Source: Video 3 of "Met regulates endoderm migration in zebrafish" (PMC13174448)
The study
The authors perturb the receptor tyrosine kinase Met, and separately its ligand Hgf, in zebrafish embryos and examine the migration of endodermal cells during gastrulation, using fixed images, live confocal imaging and cell tracking.

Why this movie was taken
It tests a previously described met allele, fh533, which disrupts the kinase domain. Embryos come from a cross of heterozygous parents and are wild-type (+/+), heterozygous (+/−) or homozygous (−/−). Tg(sox17:GFP) labels endodermal cells (shown in grey); this line also labels dorsal forerunner cells. The view is lateral, dorsal to the right. Frames are maximum projections of spinning disk confocal stacks (2 µm steps), one every 5 min for about 1.5 h from 8.5 hours post-fertilization, at 28.5°C. The clock at top left is in minutes. A title card names the first genotype (+/+); the other genotypes probably follow one after another, each with its own card and clock, but this is not certain from the two frames seen. No scale bar is visible in those frames.

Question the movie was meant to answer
How do endodermal cells move and become distributed over this period in embryos of each met genotype, and do the genotypes differ?

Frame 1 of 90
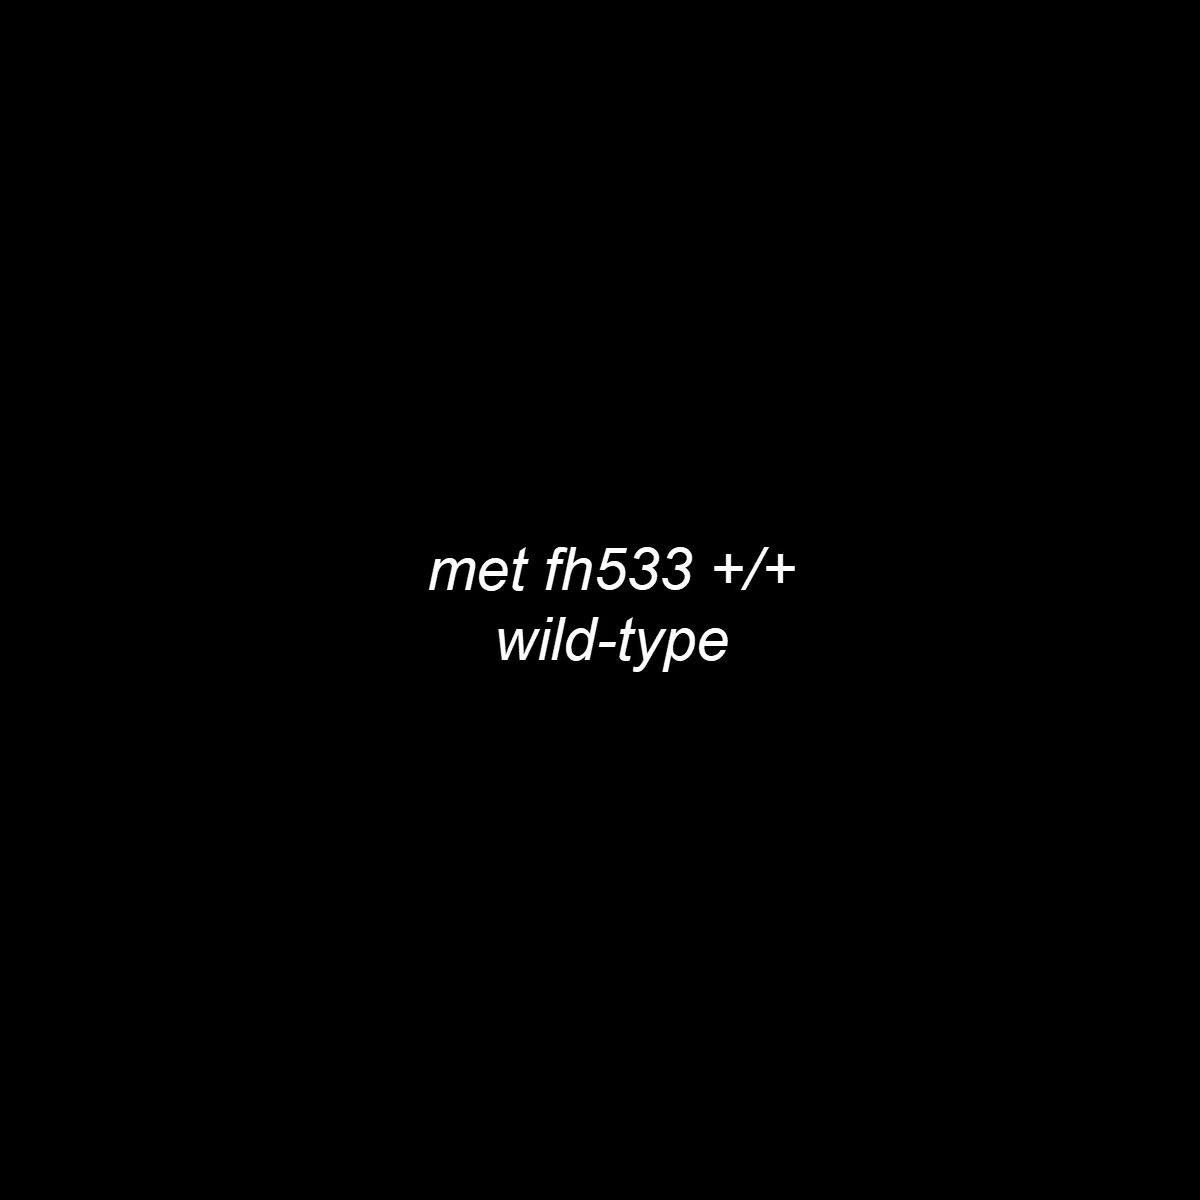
The system is the endoderm of a gastrulating zebrafish embryo, the cell layer that will form the gut lining and contribute to organs such as the liver and pancreas. Work in other embryos shows that Nodal signalling induces these cells near the margin and switches on sox17. They then move inward and spread over the yolk beneath the mesoderm, at first by a scattered, low-persistence walk. From about mid-gastrulation they become more directed, travelling toward the animal pole and dorsally, while convergence and extension of neighbouring tissues, with Cxcl12–Cxcr4 signalling tethering them to mesoderm, shape their distribution. In Tg(sox17:GFP) embryos, GFP reports these cells and also the dorsal forerunner cells, which lead the dorsal margin and later build Kupffer's vesicle.

Met is a receptor tyrosine kinase that, when bound by Hgf, drives motility and scattering in many other cells. In zebrafish its transcript is near baseline at 6 hours, then rises and is enriched in the endoderm itself during convergence (PMC13344959). The fh533 allele disrupts its kinase domain, so the experiment asks whether endodermal cells need Met's kinase signalling to migrate from 8.5 hours onward. A maternal supply of normal Met could still mask a defect in homozygotes from heterozygous mothers, but with so little transcript at 6 hours it would have to be long-lived protein.

No cells are visible yet: the card only announces the wild-type (+/+) embryo, the baseline for judging the other genotypes.

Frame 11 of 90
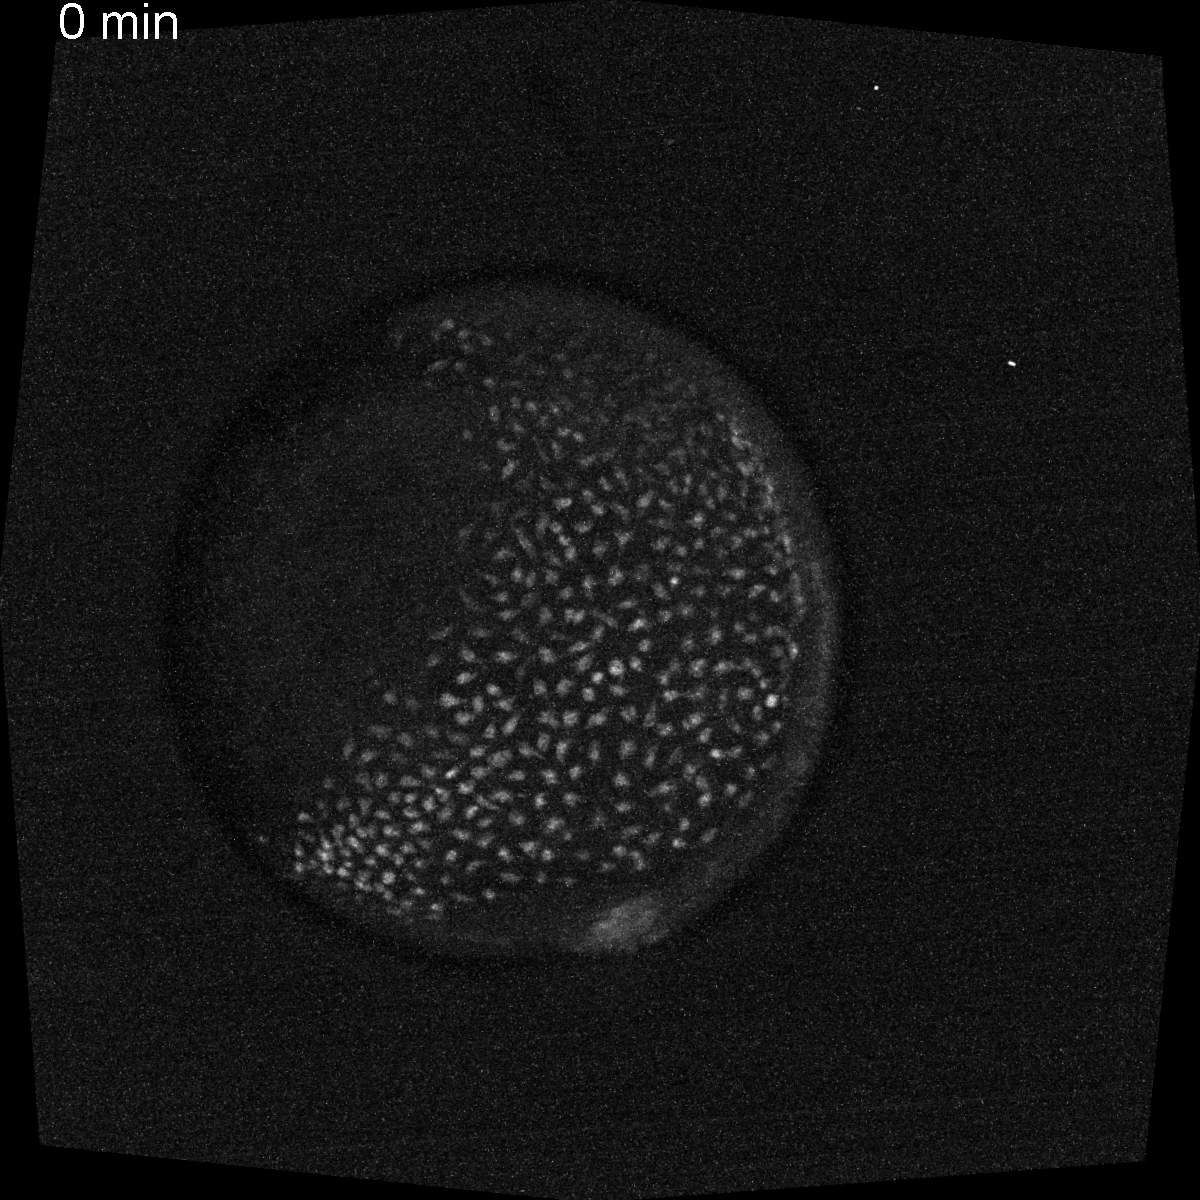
At 8.5 hours, the wild-type endoderm has already dispersed from the margin into a sparse population of separate, evenly spaced cells, rather than a continuous epithelium. Their spacing fits the earlier scattering phase known from other embryos, in which cells probably repel each other on contact; many are elongated in varied directions, as expected of motile cells, although one time point cannot show movement.

The population is lopsided. Cells reach far toward the animal pole dorsally, but ventrally they stay near the margin, leaving the ventral-animal region empty. They are most crowded at the ventral margin, though foreshortening at the curved edge exaggerates this. These ventral and lateral cells have the longest dorsal journey ahead, so a migration defect could show up there.

The diffuse GFP patch at the dorsal margin, vegetal to the scattered cells, is probably the dorsal forerunner cluster, still packed together and blurred by depth or curvature.

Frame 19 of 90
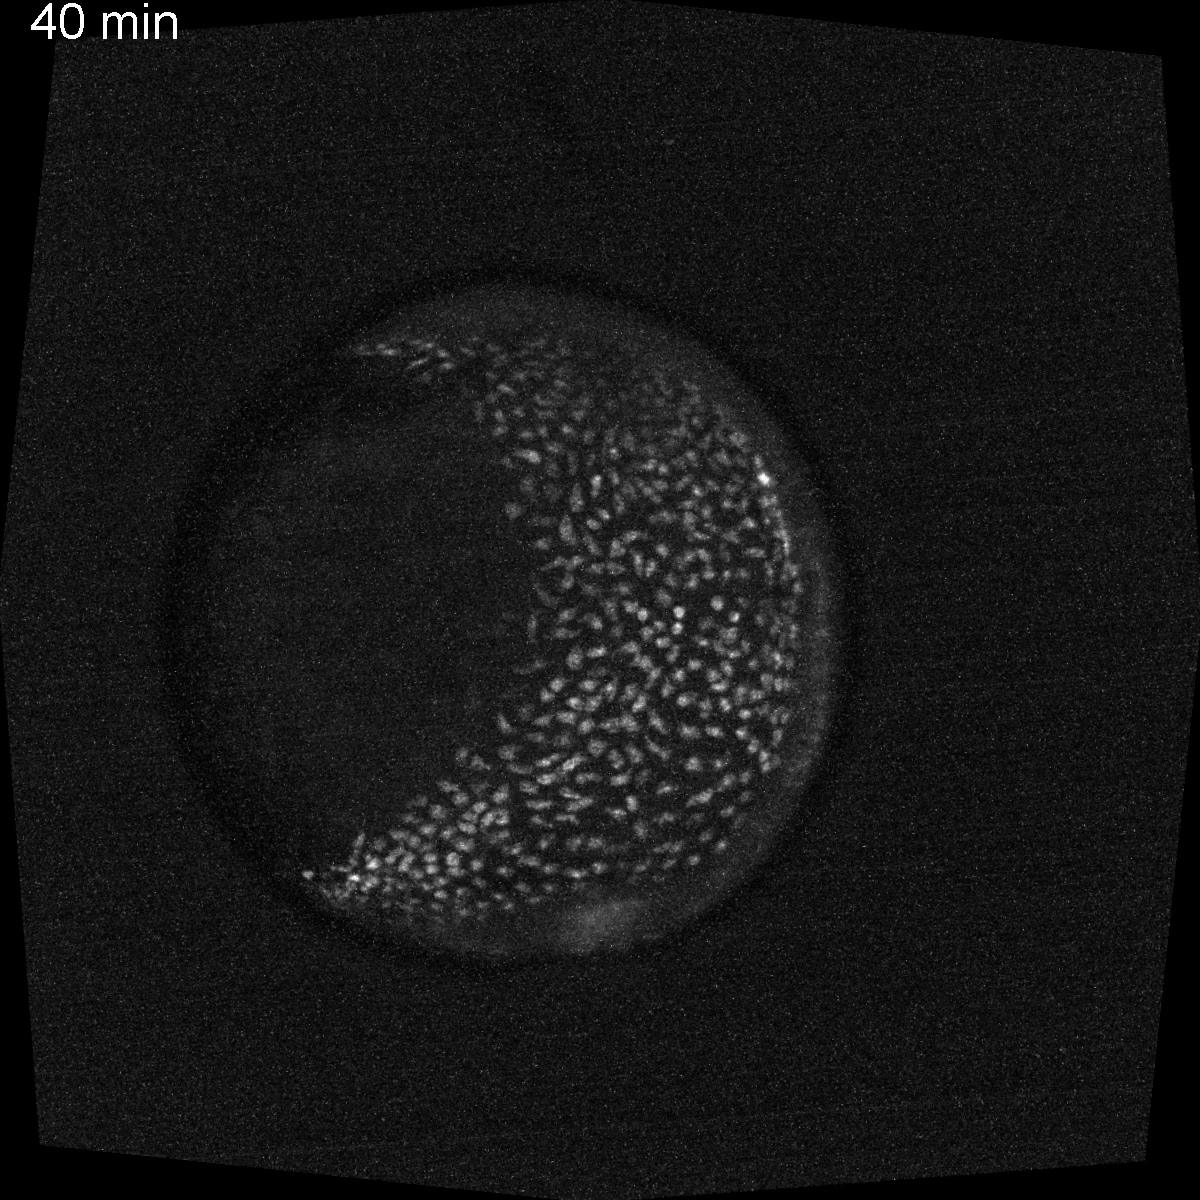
The wild-type endoderm is converging dorsally: its ventral front moves steadily toward the dorsal side through the lateral region, by about a tenth of the embryo's diameter in 40 minutes. For an embryo roughly 0.7 mm across, that is around 2 µm/min. The embryo's outline and the presumed forerunner cluster hardly shift, so rotation is an unlikely explanation. The cells crowd closer together as the field narrows, and many on its vegetal side are now elongated along the ventral–dorsal path. This suggests more directed movement, probably combining active crawling with transport by converging mesoderm; GFP alone cannot separate the two.

The ventral marginal cells still trail far behind, leaving a curved population. At the animal end, a thin stream instead lengthens ventrally, so anterior cells are spreading forward rather than joining the dorsal shift.

A few cells briefly become bright and rounded, sometimes in close pairs, probably dividing. Division may add to the crowding, but it cannot explain the front's displacement.

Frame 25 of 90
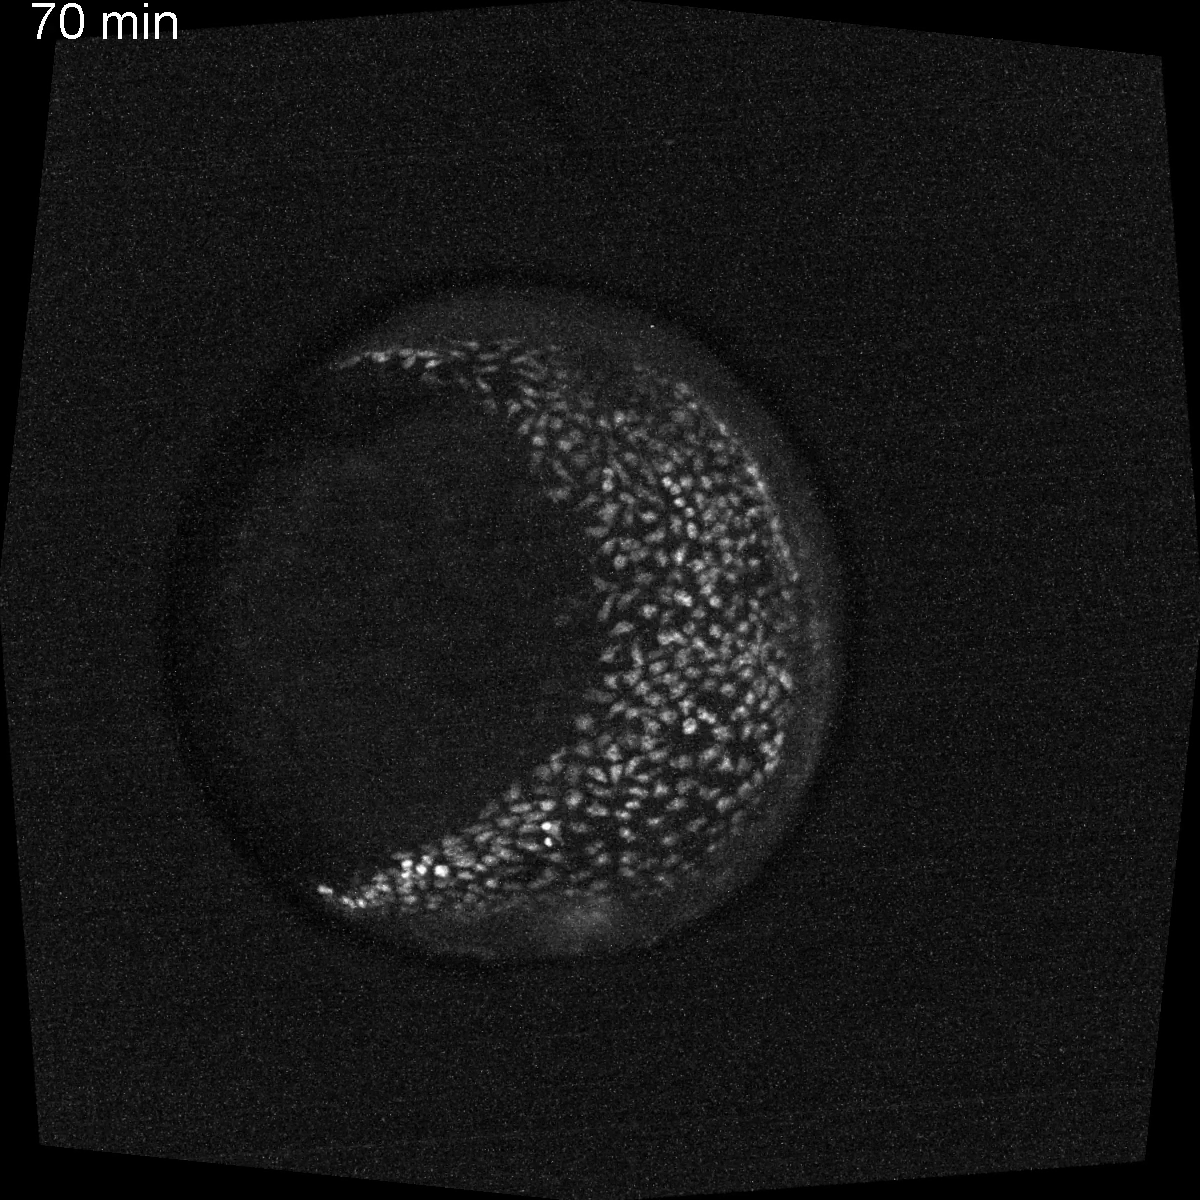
The wild-type endoderm keeps converging dorsally without visibly slowing: in 30 minutes its lateral front advances by roughly another tenth of the embryo's diameter, about 2 µm/min with the same assumed size. The broad field is now a tighter crescent, its cells more crowded but still mostly individual. A previously scattered population is thus being gathered toward the dorsal axis, where the gut will form.

The ends of the crescent behave differently. Ventral-marginal cells form a narrower, tapering arm, many elongated along it toward the dorsal side, yet its tip hardly advances, perhaps partly because displacement is foreshortened at the embryo's edge. The anterior stream lengthens further ventrally, its cells aligned in its direction, so migration there remains distinct from dorsal convergence.

Bright, rounded cells and pairs keep appearing at scattered sites, probably divisions. One compact pair in the ventral arm persists for about 20 minutes while drifting dorsally, so cell death cannot be excluded there.

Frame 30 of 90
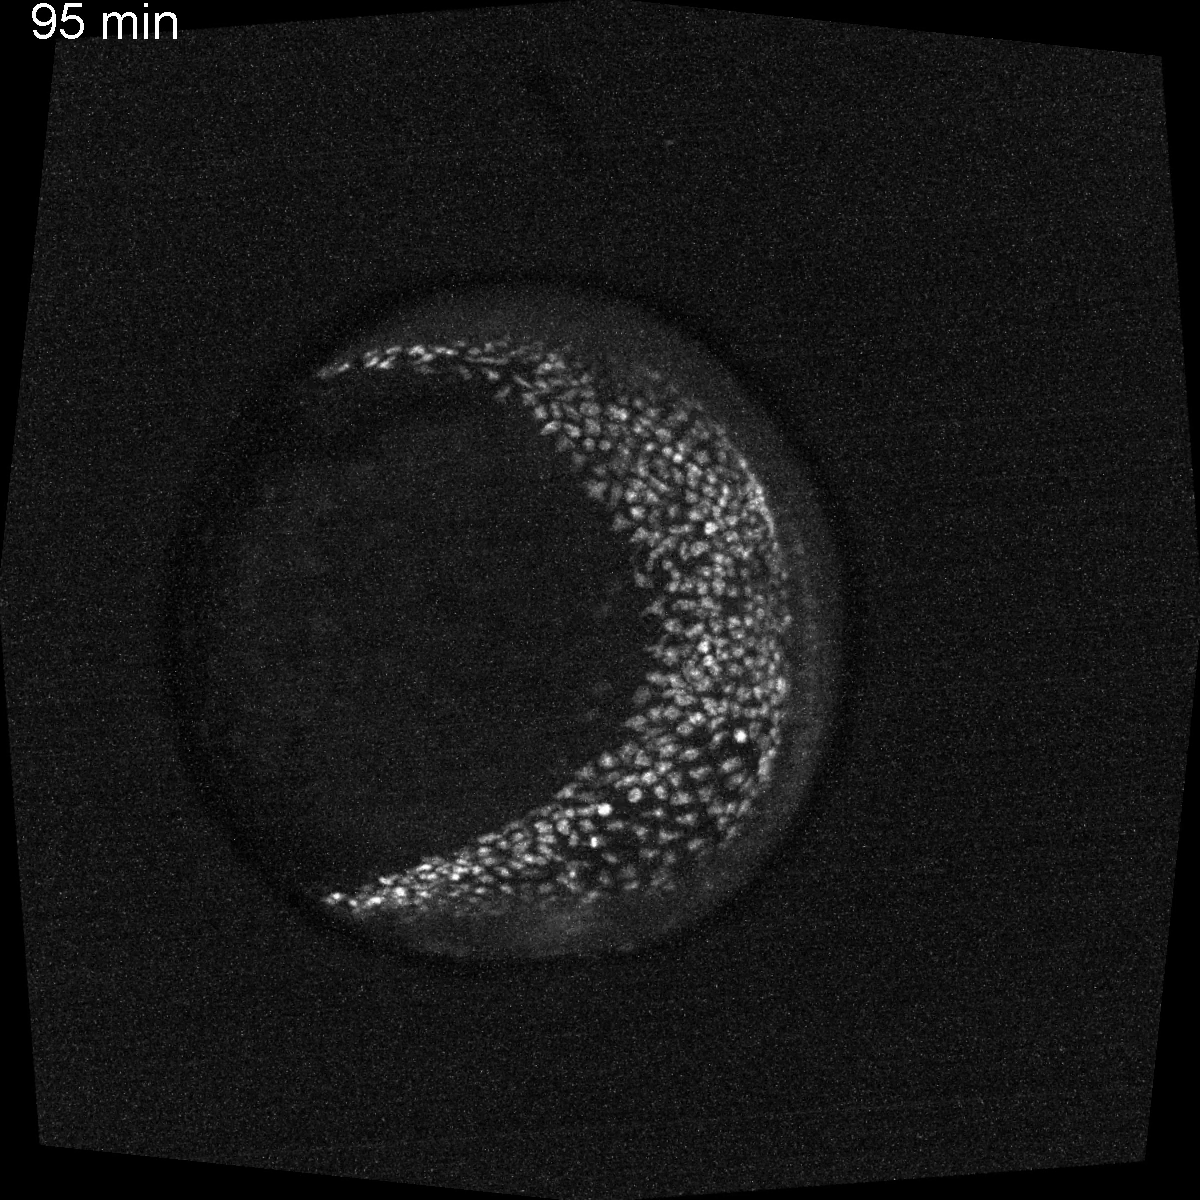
The wild-type endoderm is still converging at about 10 hours, near the end of gastrulation. Its lateral front advances by about 8% of the embryo's diameter in 25 minutes, again about 2 µm/min with the assumed size. Allowing for the embryo's curvature, this is the same pace as in the previous half hour, so there is no sign of slowing. Cells nearest the dorsal border move several times more slowly than the front in this projection, while the mid-lateral band loses roughly a quarter of its projected width, so trailing cells pack up behind those ahead. That border lies close to the embryo's visible edge, so some cells may also pass out of sight around it.

The ventral-marginal arm thins as its inner edge moves, but its tip stays near the margin. The anterior stream extends only slightly and its cells remain aligned along it.

Bright round cells and pairs appear and fade within one or two frames at changing sites, as expected of divisions. The presumed forerunner patch dims and becomes more diffuse, perhaps as it moves deeper or around the vegetal edge. Together, sustained convergence and anterior extension give the baseline for the other genotypes.

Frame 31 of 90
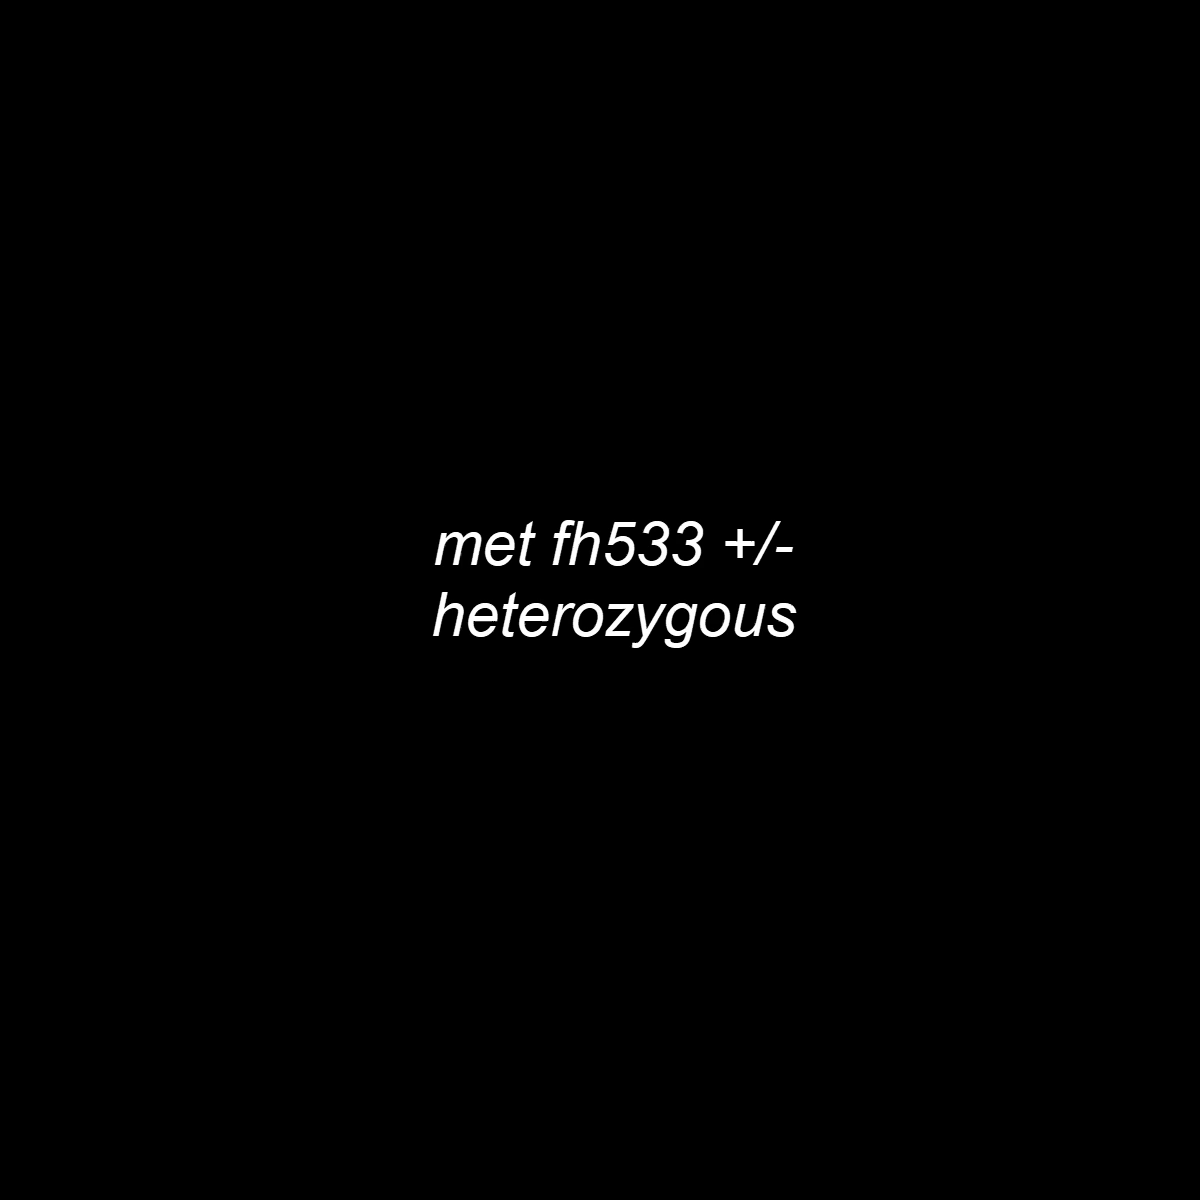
The wild-type sequence ends here with its endoderm still converging at 95 minutes, so the baseline has no visible stopping point. The card now introduces a heterozygous (+/−) embryo, and no cells are visible yet.

Endodermal cells in this embryo carry one intact copy of met and one fh533 copy. If one copy makes enough receptor, dorsal convergence and anterior extension should resemble the wild type. A defect could arise if half the dose is too little. It could also arise if the mutant protein is made and reaches the membrane: Met signals as a dimer whose kinase domains phosphorylate each other, so a kinase-dead partner could interfere with the normal receptor. Whether fh533 protein is stable cannot be told from this movie.

The useful comparisons will be the lateral front's speed and the anterior stream's extension, allowing for differences in starting stage, mounting and individual embryos.

